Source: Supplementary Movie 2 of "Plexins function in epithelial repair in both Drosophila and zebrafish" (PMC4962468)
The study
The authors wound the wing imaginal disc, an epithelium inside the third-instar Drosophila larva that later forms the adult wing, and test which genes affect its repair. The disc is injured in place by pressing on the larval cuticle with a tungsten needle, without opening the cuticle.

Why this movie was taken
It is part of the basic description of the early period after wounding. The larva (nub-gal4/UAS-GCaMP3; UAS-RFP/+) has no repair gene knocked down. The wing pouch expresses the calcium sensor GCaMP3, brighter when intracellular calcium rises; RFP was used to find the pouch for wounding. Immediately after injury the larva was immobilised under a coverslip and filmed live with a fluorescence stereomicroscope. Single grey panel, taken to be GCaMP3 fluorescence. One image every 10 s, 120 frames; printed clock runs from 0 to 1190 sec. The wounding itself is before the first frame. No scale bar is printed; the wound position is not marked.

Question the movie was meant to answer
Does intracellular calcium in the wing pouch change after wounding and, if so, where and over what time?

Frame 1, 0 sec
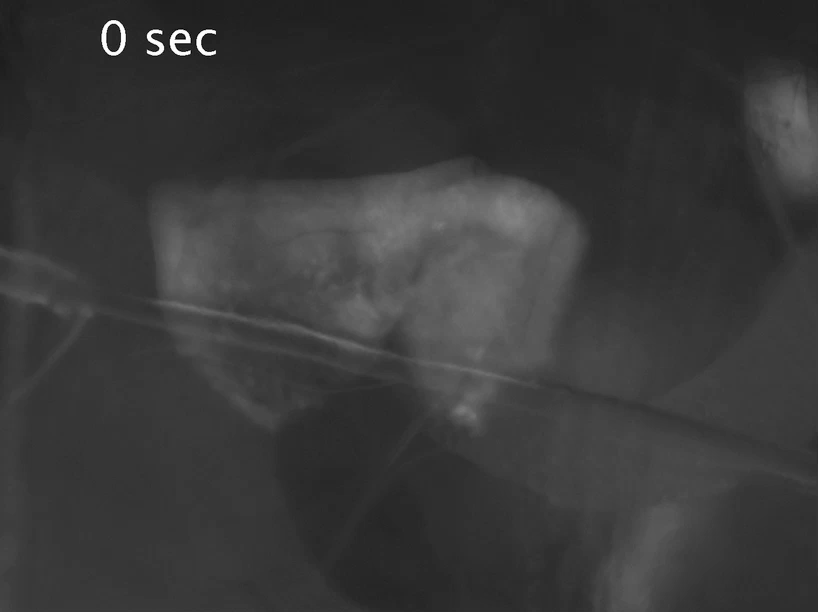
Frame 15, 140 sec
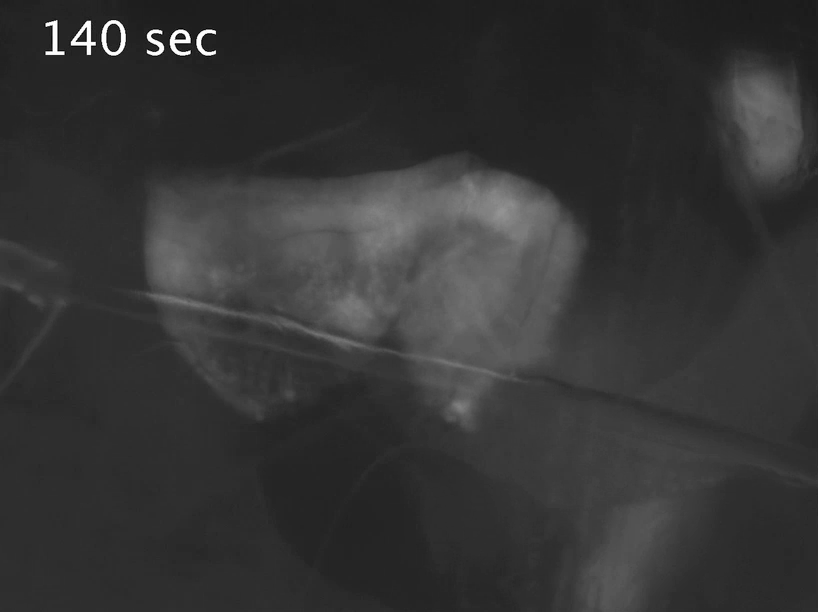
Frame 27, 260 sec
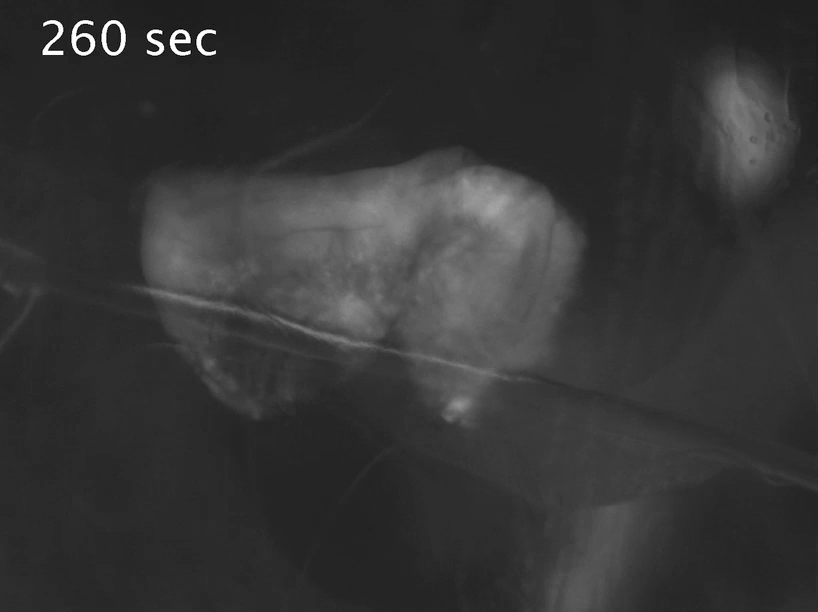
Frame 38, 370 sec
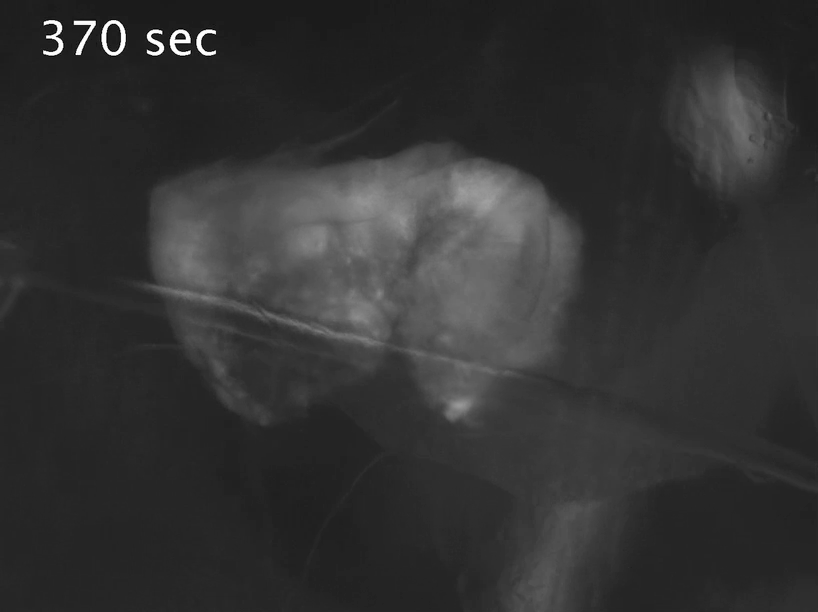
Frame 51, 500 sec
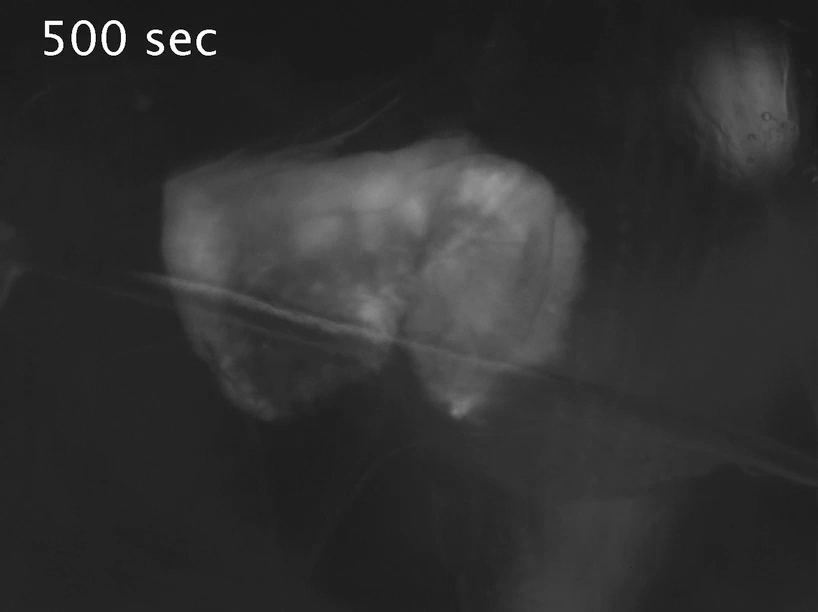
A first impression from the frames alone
Slow, staggered, multi-patch GCaMP3 rise without a visible front. Seen: from about 60 sec separate patches brighten over minutes and peak at different times, while the surrounding larva dims. The lobe margin and cleft patch lead, and the patch below the fold comes last, at about 300-370 sec. No front connects them. Known: wound calcium in epithelia is usually described as a fast flash from the wound edge, and slower IP3-receptor and gap-junction dependent waves occur in struck wing discs. Inference: cell groups may respond with different thresholds or delays to a diffusing damage signal, or to strain left by the blunt press. This movie may therefore catch a second, regional phase after a missed flash. Focus sharpens over the same interval and could inflate the rise.

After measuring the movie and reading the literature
Slow, patchy calcium-sensor rise after pressing wing disc
In one fly larva whose developing wing was bruised through the skin, calcium-sensor brightness rose patch by patch over about six minutes rather than in one flash, a response the paper's own kymograph displays and close to a slow response described in another 2016 study.

This is one wounded disc without an RFP ratio, an unwounded mounted larva or a marked wound. Whether the brightening is all calcium, whether the wound caused it, and how it travels are therefore untested.

What is seen is a slow, uneven rise and fall. Of 287 bright blocks, 114 gain more than 12%; 110 of these peak at 250-600 s, and 106 lose at least half of the gain by the end. None reaches its peak by 200 s. Half-rise spans 140-270 s and repeats between odd and even frames, while surrounding tissue dims. The lobe margin, a strip and the patch beside the cleft reach half-rise at 150-180 s; the patch below the fold does so at 270 s in small boxes but 220 s in larger ones. The lobe centre hardly rises, the lower rim does not, and the left edge never falls.

The exact order is soft: timings from two registrations agree only moderately (rho 0.53). I first read a leftward spread in the larger lobe. It beats a plain shuffle, but neighbouring tissue is naturally similar, and against patterns with that similarity it usually does not stand out (p 0.10-0.69, except 0.005 for the shortest range). I withdraw it. The method finds implanted fronts easily, so a clean disc-wide front is absent; a rough local one is undecided.

Focus improves over the same minutes. Defocusing a static frame makes at most 4 of 114 blocks gain 12%, and sharpness does not predict gain or timing overall. In the larger lobe there is a weak inverse timing link (rho -0.25). Tilt in depth was not tested and could shape amplitudes.

The paper plots this response. Figure 1b shows several hot patches and a kymograph building over minutes, although the text says rapid. The full supplementary text has no calcium experiment, and the only other movie opened has no calcium sensor.

Restrepo and Basler struck discs the same way and saw an immediate local rise, then slow waves within 30 min in 10 of 16 discs; squeezing under a coverslip was also linked to waves. A known slow disc response is the likeliest account, at about 60%. Uneven regional timing in one disc is all that might be new. The practical caution is that this 'flash' takes nearly six minutes to peak.

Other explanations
1) Tilt, flattening or focus as the main cause (20%), contributing to amplitude (60%). Simple blur fails (0-4 of 114 blocks), but motion in depth cannot be tested in a wide-field movie; the left edge that never falls is compatible with it. 2) Registration or overlap at the cleft (10% for the whole finding): likely for the very late cleft-edge peak; warped/rigid timing rho only 0.53. 3) Coverslip pressure rather than the wound: squeezed larvae can show slow waves; not separable, overlaps the best reading. 4) Travelling slow wave: apparent spread 0.8-2 px/s in most variants but 2-11 px/s in some, and not beyond autocorrelated chance; not established. 5) Independent regional delays: fits the scatter equally; not established. 6) Fast flash seen late (5%): signal still climbs to 340 s, though an earlier flash before frame 1 is possible.

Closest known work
Nearest: PMC4980486 (opened). Same: wing disc, blunt punch without piercing cuticle, in vivo GCaMP; immediate local rise, then in 10/16 discs a slow wave within 30 min (0.76 um/s, 3.7 min), needing InsP3R, SERCA and Inx2; coverslip squeezing also associated with waves. Differs: GCaMP6s, a propagating front, and passages read do not describe regional delays in a bisected disc. What is left as new: only this uneven regional timing, in one disc. PMC8601605 (passages opened): spikes, local transients, waves and fluttering in wing discs. PMC5317010 (passages opened): spatially confined spikes in wing discs in vivo. PMC3629559 (not opened, abstract only): instantaneous wound flash in fly embryo.

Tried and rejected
Withdrawn from my first version: a coarse leftward spread in the larger lobe at a speed like published slow waves; it beat a plain shuffle but not most autocorrelated nulls, and speed depended on background subtraction. Also corrected: below-fold is the latest named patch by half-rise in small boxes. Distance from an assumed cleft line: rho 0.38 overall, 0.21 (p=0.37) in the right lobe, with the same autocorrelation caveat. Whole-disc radial fit R2 0.18. Simple blur: 0-4 of 114 blocks. Background-subtracted whole-disc gain (65%) not used. Three searches gave nothing closer.

